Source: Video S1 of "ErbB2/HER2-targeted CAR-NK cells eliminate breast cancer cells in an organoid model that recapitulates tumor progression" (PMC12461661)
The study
The authors build mouse mammary organoids as a model of breast cancer and test NK-92/5.28.z cells, a human NK cell line engineered with a chimeric antigen receptor (CAR) that recognises ErbB2 (HER2), against them.

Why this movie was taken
It follows one intact C-CKP organoid co-cultured with NK-92/5.28.z cells. C-CKP cells are mouse mammary epithelial cells with activated Kras G12V and no p53, but without ErbB2; a companion movie shows organoids that also express human ErbB2. Yellow: sfGFP reporter in the organoid cells. Magenta: NK-92/5.28.z cells labelled with CellTrace Far Red. Cyan: a caspase-3/7 substrate that becomes fluorescent when these enzymes, markers of apoptosis, are active. Single panel; each frame is a maximum intensity projection of a confocal stack (20x), apparently edge-filtered, so cells look like outlines. One frame every 15 min for about 12 h; the printed clock runs 00:00 to 11:45, which fits hours:minutes (the legend says minutes:seconds). No scale bar in the frames.

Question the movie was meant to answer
How do the organoid and the NK cells behave during co-culture, and does the reporter or caspase signal change, where and when?

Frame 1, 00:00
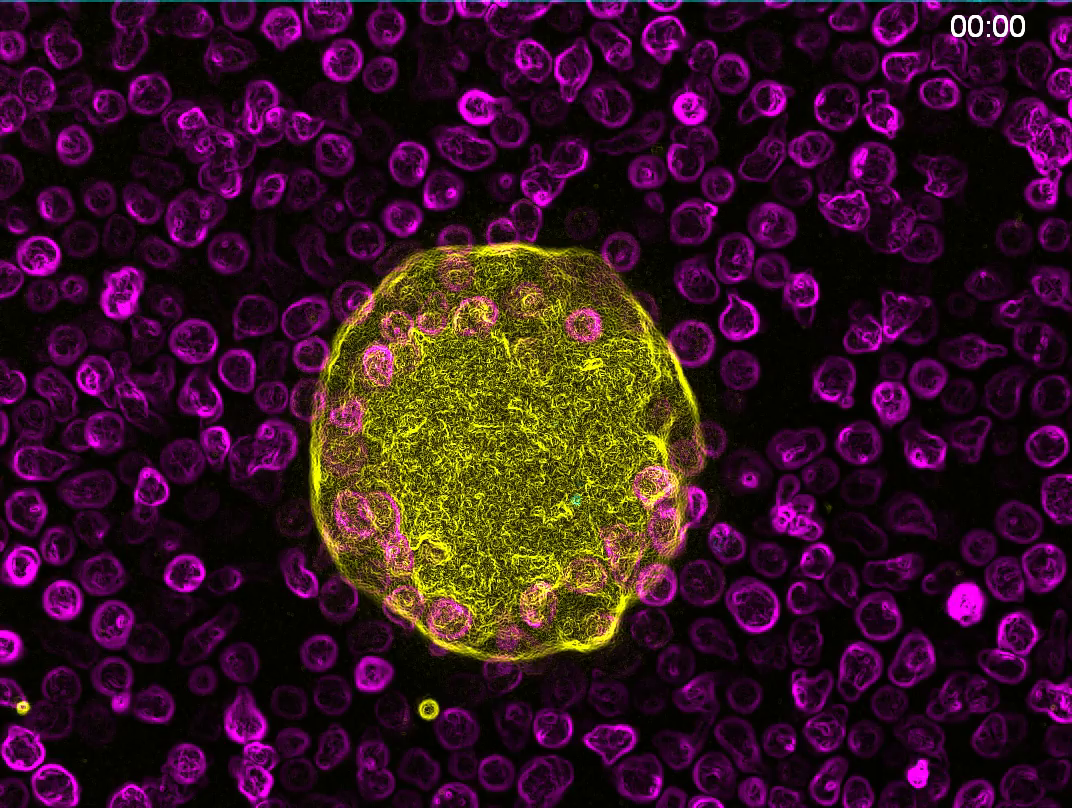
The system is an epithelial organoid facing cytotoxic lymphocytes. C-CKP mammary cells carry active Kras and lack p53, so they have growth drive and a weakened damage checkpoint, yet they remain joined as one cohesive body. NK-92/5.28.z cells crawl, touch and sample surfaces. When enough activating receptors engage, NK cells polarise and release perforin and granzymes, which can activate caspases or rupture the target membrane. Here the CAR has no ErbB2 to bind, so any attack would have to rely on the NK cells' own receptors, whose fit to mouse ligands may be imperfect. The movie therefore probes CAR-independent killing.

At the start, the organoid is intact: sfGFP fills it up to a smooth, continuous border, as expected if the cells retain their cytoplasm. NK cells are abundant all around it. Many are round, while others are elongated or drawn into a tail, a shape typical of crawling lymphocytes. Some overlap the organoid, mostly near its rim, but the projection cannot tell whether they lie on, beneath or inside the epithelium. Caspase-3/7 signal is limited to one tiny spot within the organoid outline, probably background cell death. Two small sfGFP-positive bodies lie apart, perhaps shed cells or fragments.

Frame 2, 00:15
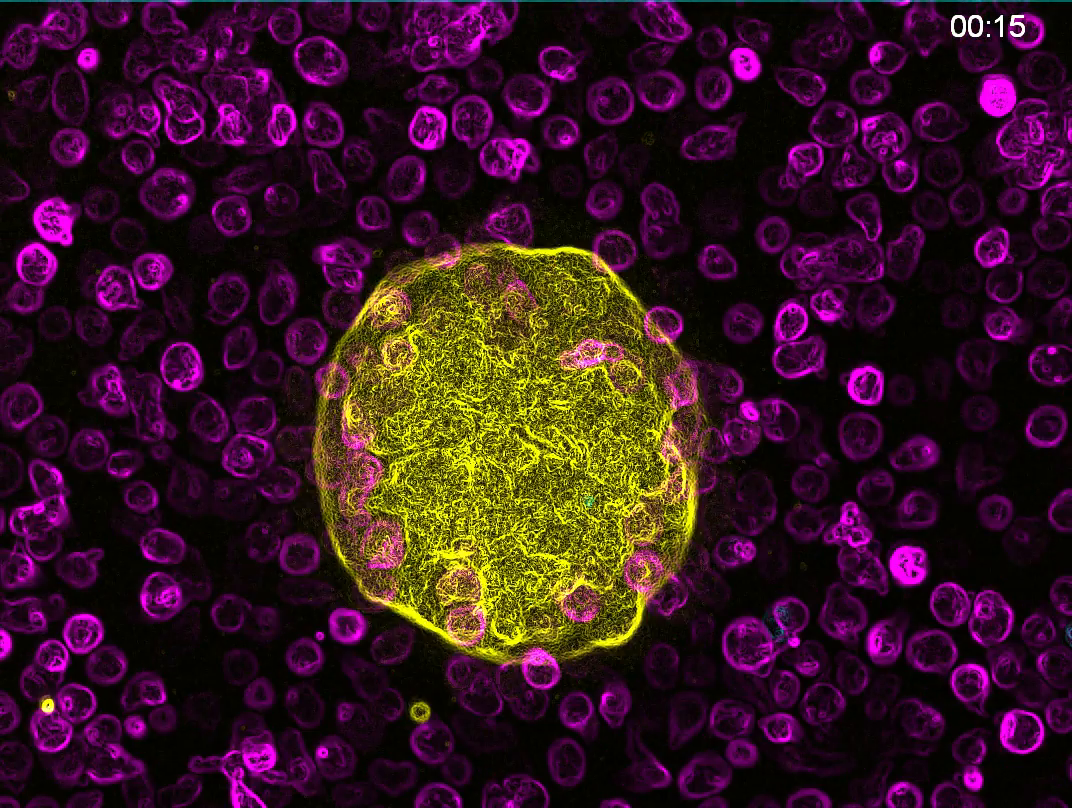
The NK cells are searching, and the organoid has not yet responded. Most NK cells around it have changed position and shape so much in 15 minutes that few can be matched between frames, which fits active crawling, although drift of loosely held cells could add to it. Those overlapping the rim have also rearranged. Some contacts have probably broken and re-formed rather than settled into lasting synapses, but this sampling interval is too coarse to time them.

The epithelium keeps its sfGFP, size and continuous border, so there is no sign of membrane rupture or shedding. Its small caspase-3/7 spot persists without spreading. Two new, dim caspase patches lie among NK cells away from the organoid and carry no visible sfGFP, so they are more likely dying NK cells or their debris than epithelial targets.

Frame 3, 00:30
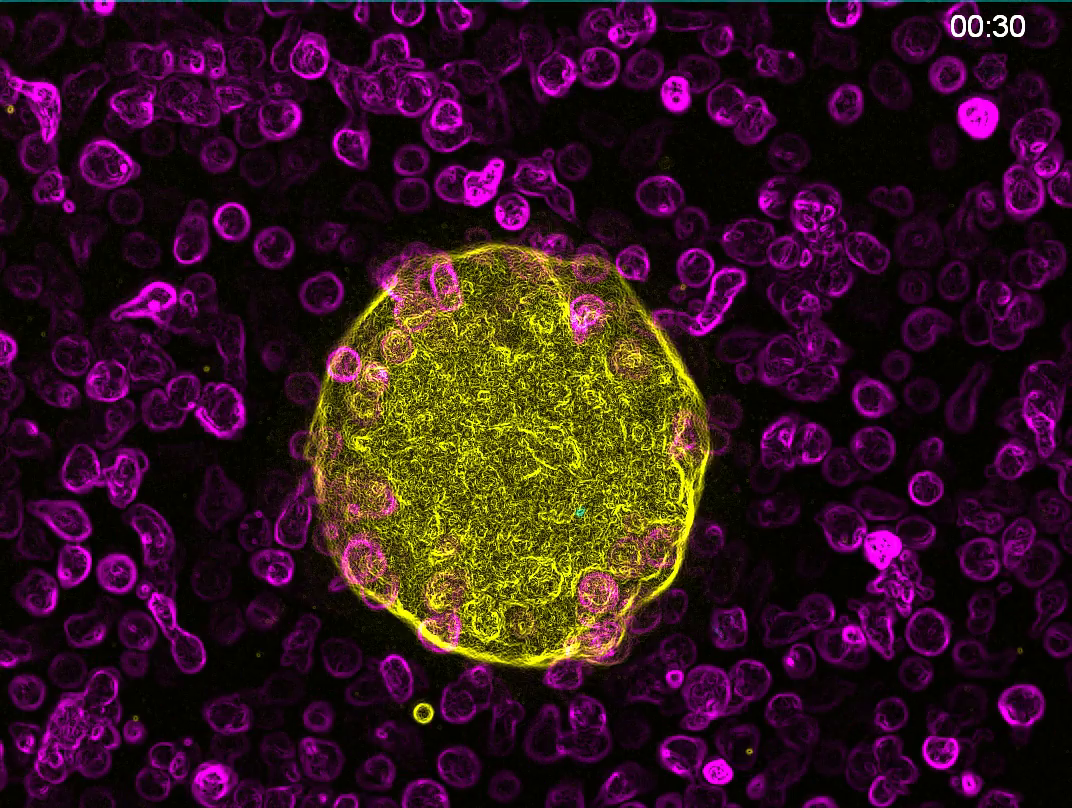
The NK cells keep patrolling, and the organoid still shows no injury. Nearly all of those around it have moved again. Several are now strongly polarised, with a rounded front and narrow tail, the shape of a lymphocyte pulling itself forward by actomyosin contraction. The organoid and one nearby sfGFP-positive body have barely moved, so crawling explains this better than bulk drift, although those two may simply be better anchored. NK cells still overlap mainly the organoid's rim, in a new arrangement, which suggests brief sampling rather than long-lived attachment.

The epithelium keeps its sfGFP and continuous border; its outline bends only slightly, perhaps through epithelial movement or pressure from NK cells. Its lone caspase-3/7 spot neither grows nor spreads, so contact is not yet producing detectable apoptosis. The caspase patches among the NK cells are gone, as is the other sfGFP body. All were probably loose and carried out of the imaged volume, since activated substrate usually stays in dead cells.

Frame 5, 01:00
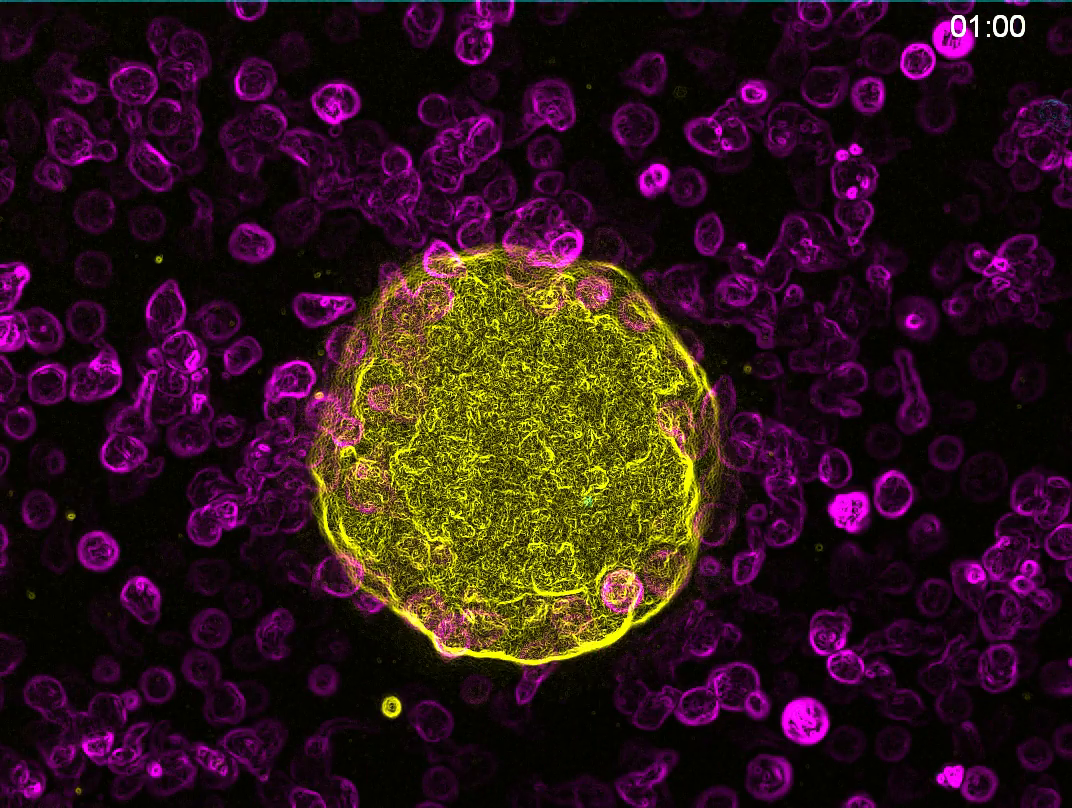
The NK cells are now collecting against the epithelium, and some contacts last longer than I suggested. More of them crowd the organoid's upper and left borders, consistent with crawling cells slowing where they adhere, though chance encounters could do the same. One NK cell at the lower right rim has probably stayed in nearly the same place since 00:30, so my earlier picture of only brief sampling was too simple. A stable contact could be a synapse or mere adhesion; the frames cannot show whether lytic granules were released.

The organoid keeps its overall size and sfGFP, but its rim has become less even: along both flanks, a fainter sfGFP-positive fringe now lies outside the sharpest border, where NK cells overlap it. Edge cells may be shifting or being pushed apart, although the projection could also superimpose borders at different depths. Caspase-3/7 remains a faint spot in the organoid, while a separate dim patch lies among distant NK cells, so apoptosis is not spreading through the epithelium.

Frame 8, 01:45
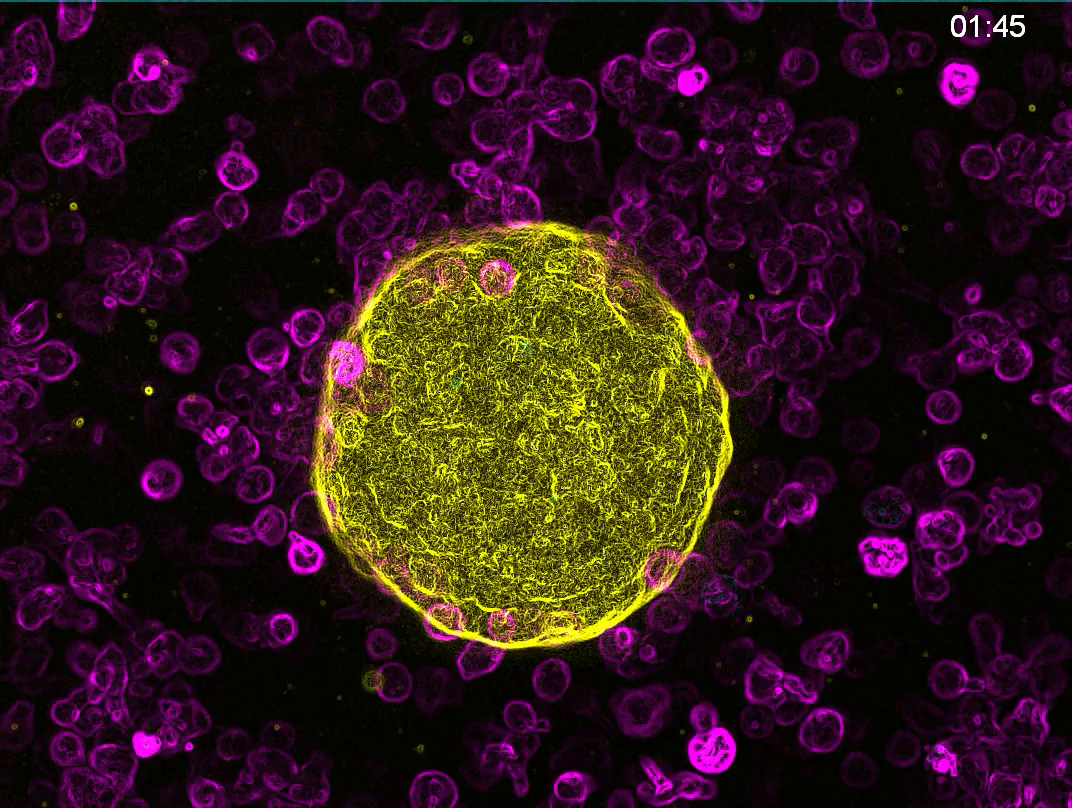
The organoid is withstanding contacts that now outlast simple sampling. One NK cell has stayed near the lower right rim throughout, and others have held at the upper left and top for at least 30 minutes, probably long enough to deliver lytic granules if a working synapse had formed. No caspase-3/7 signal follows at these sites, so the cells are probably adhering without enough activating input to kill, or the epithelium resists the hit.

The uneven rim I noted at 01:00 has largely smoothed as fewer NK cells overlap it, which favours reversible displacement or overlap over injury. The epithelium keeps its sfGFP and its outline covers about 5% more area than at 01:00, so it is not being eroded; its few tiny caspase spots flicker without spreading.

Caspase activity is clearer among the NK cells: a dim signal persists in one beside the lower right rim, and another has appeared farther out, both without sfGFP, so these are probably dying effectors. The loose sfGFP body below the organoid dims again without caspase, as it did at 00:15 before recovering, so sinking out of focus is likelier than leakage.

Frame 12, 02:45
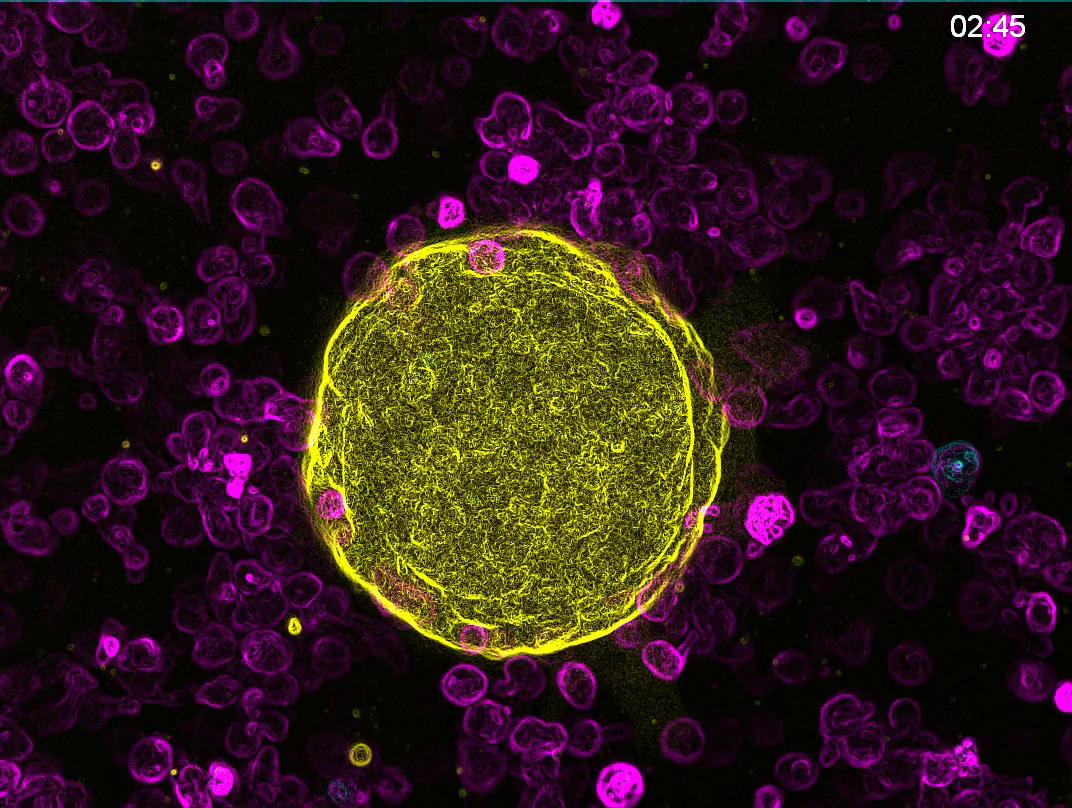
The epithelium is still tolerating prolonged NK contact, but its edge is reorganising. One NK cell has remained at the upper rim for the whole hour, while another has held for at least 15 minutes in a pocket of the left edge; neither site gains caspase-3/7 signal. These contacts probably provide adhesion without enough activation to kill. Fewer NK cells now overlap the rim as a whole.

From 02:15, a second contour becomes clearer inside the right border, and a very faint sfGFP haze builds outside the right and lower edges. Edge cells may be spreading thin protrusions or loosening, though different depths could superimpose. Leakage seems less likely, because sfGFP stays strong and the main outline has widened to about 10% more area than at the start; the organoid is probably beginning to flatten and spread.

Caspase rises clearly only in a cell well to the right, which lacks visible sfGFP and is probably a dying NK cell. The loose sfGFP body below brightened by 02:00 and has stayed bright, so its earlier dimming was a focus change if it is the same body. A second, smaller body now lies near the lower left rim, but its origin is unclear.

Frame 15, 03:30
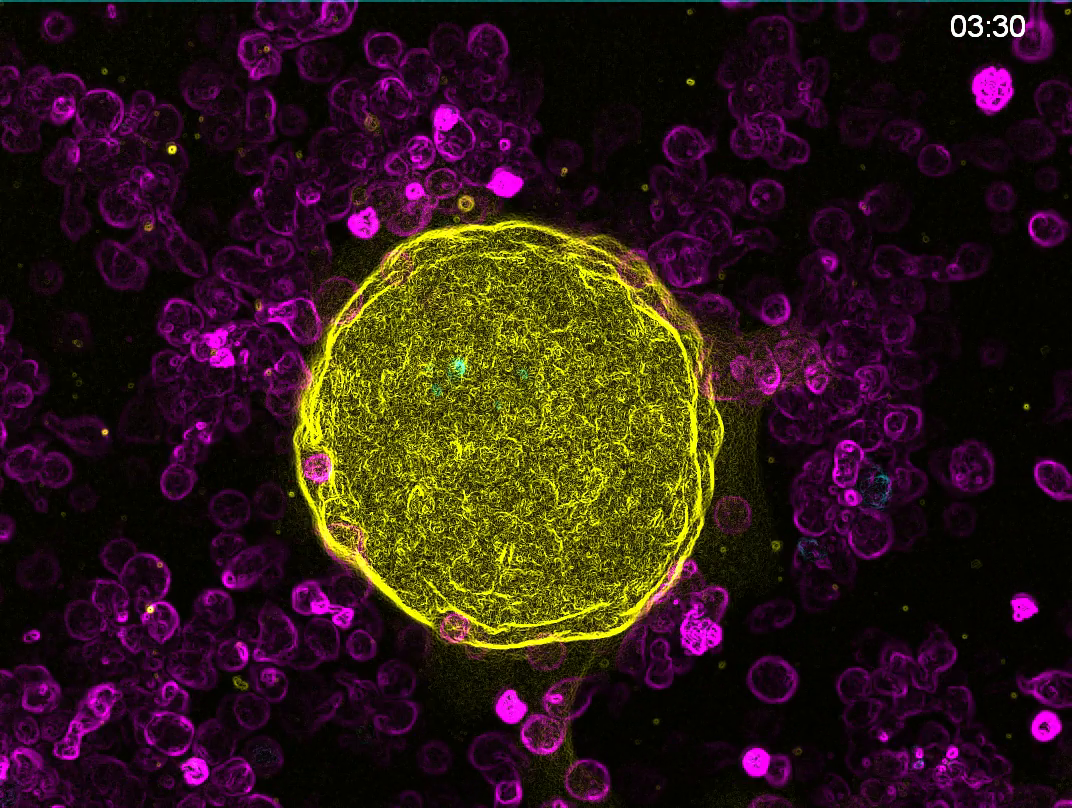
The epithelium now shows its first sustained rise in caspase-3/7 activity, deep within its outline rather than at the NK-covered rim. Faint spots at 03:00 strengthen by 03:15, and by 03:30 one is distinct, with dimmer ones nearby. No NK cell is visible there, so a few cells are probably dying of internal stress or crowding, though the projection could hide an effector or place debris from above or below over the organoid.

The rim contacts remain unproductive: NK cells in the left pocket and at the lower edge persist throughout without local caspase, while the upper-rim cell is gone by 03:00 and another there at 03:15 has left by 03:30.

The sfGFP haze extends farther to the right and below, developing a defined edge and a narrow strand. This favours thin epithelial extensions over freely diffusing leakage, although out-of-focus light may contribute. The main outline stays strongly sfGFP-positive and has not shrunk, covering slightly more area than at 02:45, so the new caspase activity is confined and the organoid's integrity holds.

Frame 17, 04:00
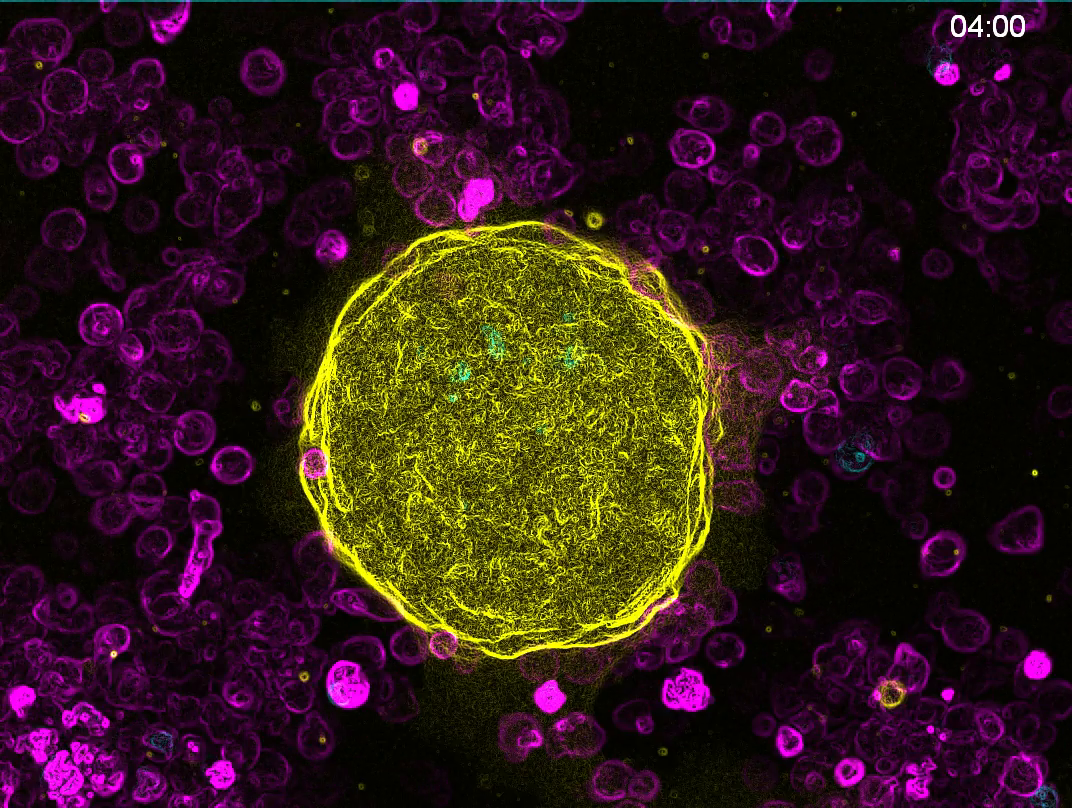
The epithelium's internal apoptosis has broadened to more cells, yet it remains a minor loss. The caspase-3/7 site seen at 03:30 persists, a larger patch appears beside it by 03:45, and by 04:00 several faint foci are scattered through the upper interior. Persistence in the same region argues against flicker, but neighbouring cells could be dying independently, or one apoptotic cell's debris could be dispersing. No NK cell is clearly visible at these foci, although a hidden one remains possible.

NK cells at the left pocket and lower edge hold throughout without local caspase, strengthening the case for adhesion without effective killing. Around the organoid, NK cells begin to thin out from the zone just outside its border. A few caspase-positive cells among the effectors are probably dying NK cells.

The sfGFP haze now also reaches the left and upper flanks, and its area grows by about half within 30 minutes; the lower strand widens by 03:45, then merges into it. A thin cell sheet spreading beneath the organoid explains this best, because the haze keeps definite margins whereas leaked protein would disperse into the medium, though out-of-focus light may add to it. The organoid's bright sfGFP and slowly widening outline argue against widespread lysis.

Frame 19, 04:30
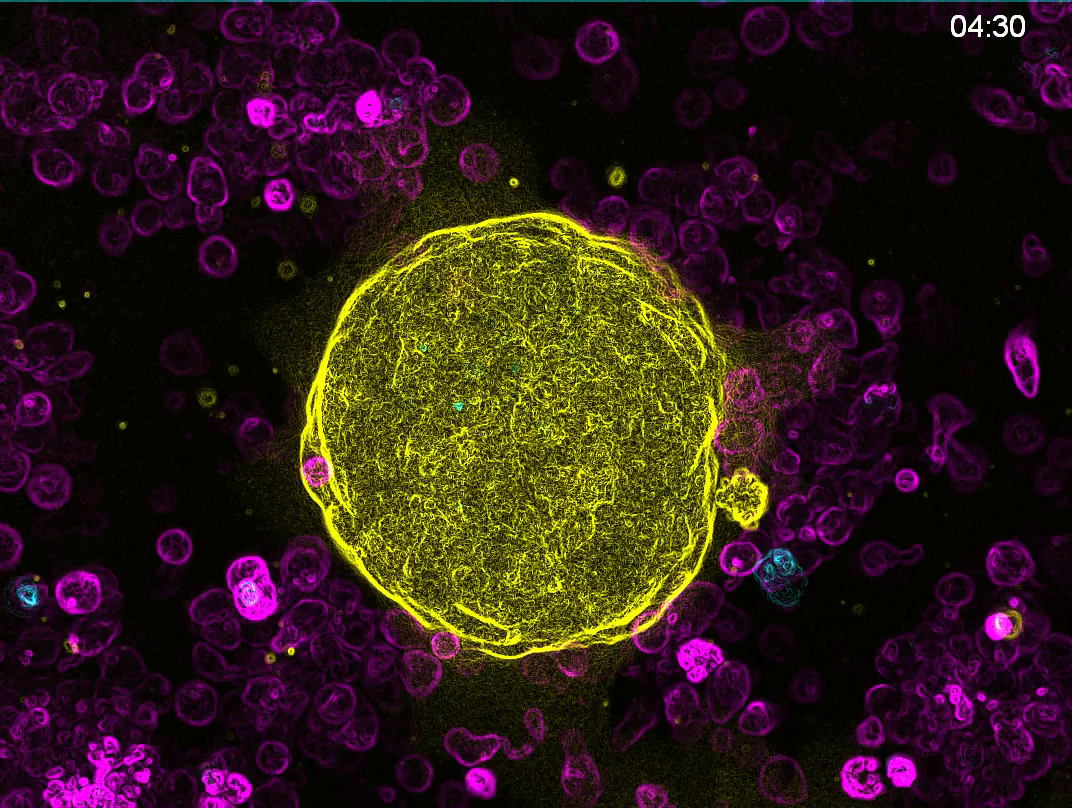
The epithelium appears to shed its first cell or cell fragment, while the internal apoptosis fails to spread. At 04:15 a cluster of sfGFP-bright blebs sits on the lower right rim, and by 04:30 it forms one lobed body just outside. Such blebbing happens when actomyosin contraction pushes cytoplasm through a weakened cortex, and it fits a dying cell being extruded. The body shows no caspase-3/7 signal, so death may be caspase-independent or below detection, or this may be a living cell that blebs. NK cells lie close by, but no earlier stable contact there ties them to it, and a loose body could have drifted in. The rim beside it stays closed.

Inside, the patches fade to essentially one compact spot, so the broadening I described at 04:00 was transient; debris may be condensing or being cleared. NK cells in the left pocket and at the lower edge still hold without local caspase. The caspase-positive cell near the lobed body lacks visible sfGFP and is probably a dying NK cell.

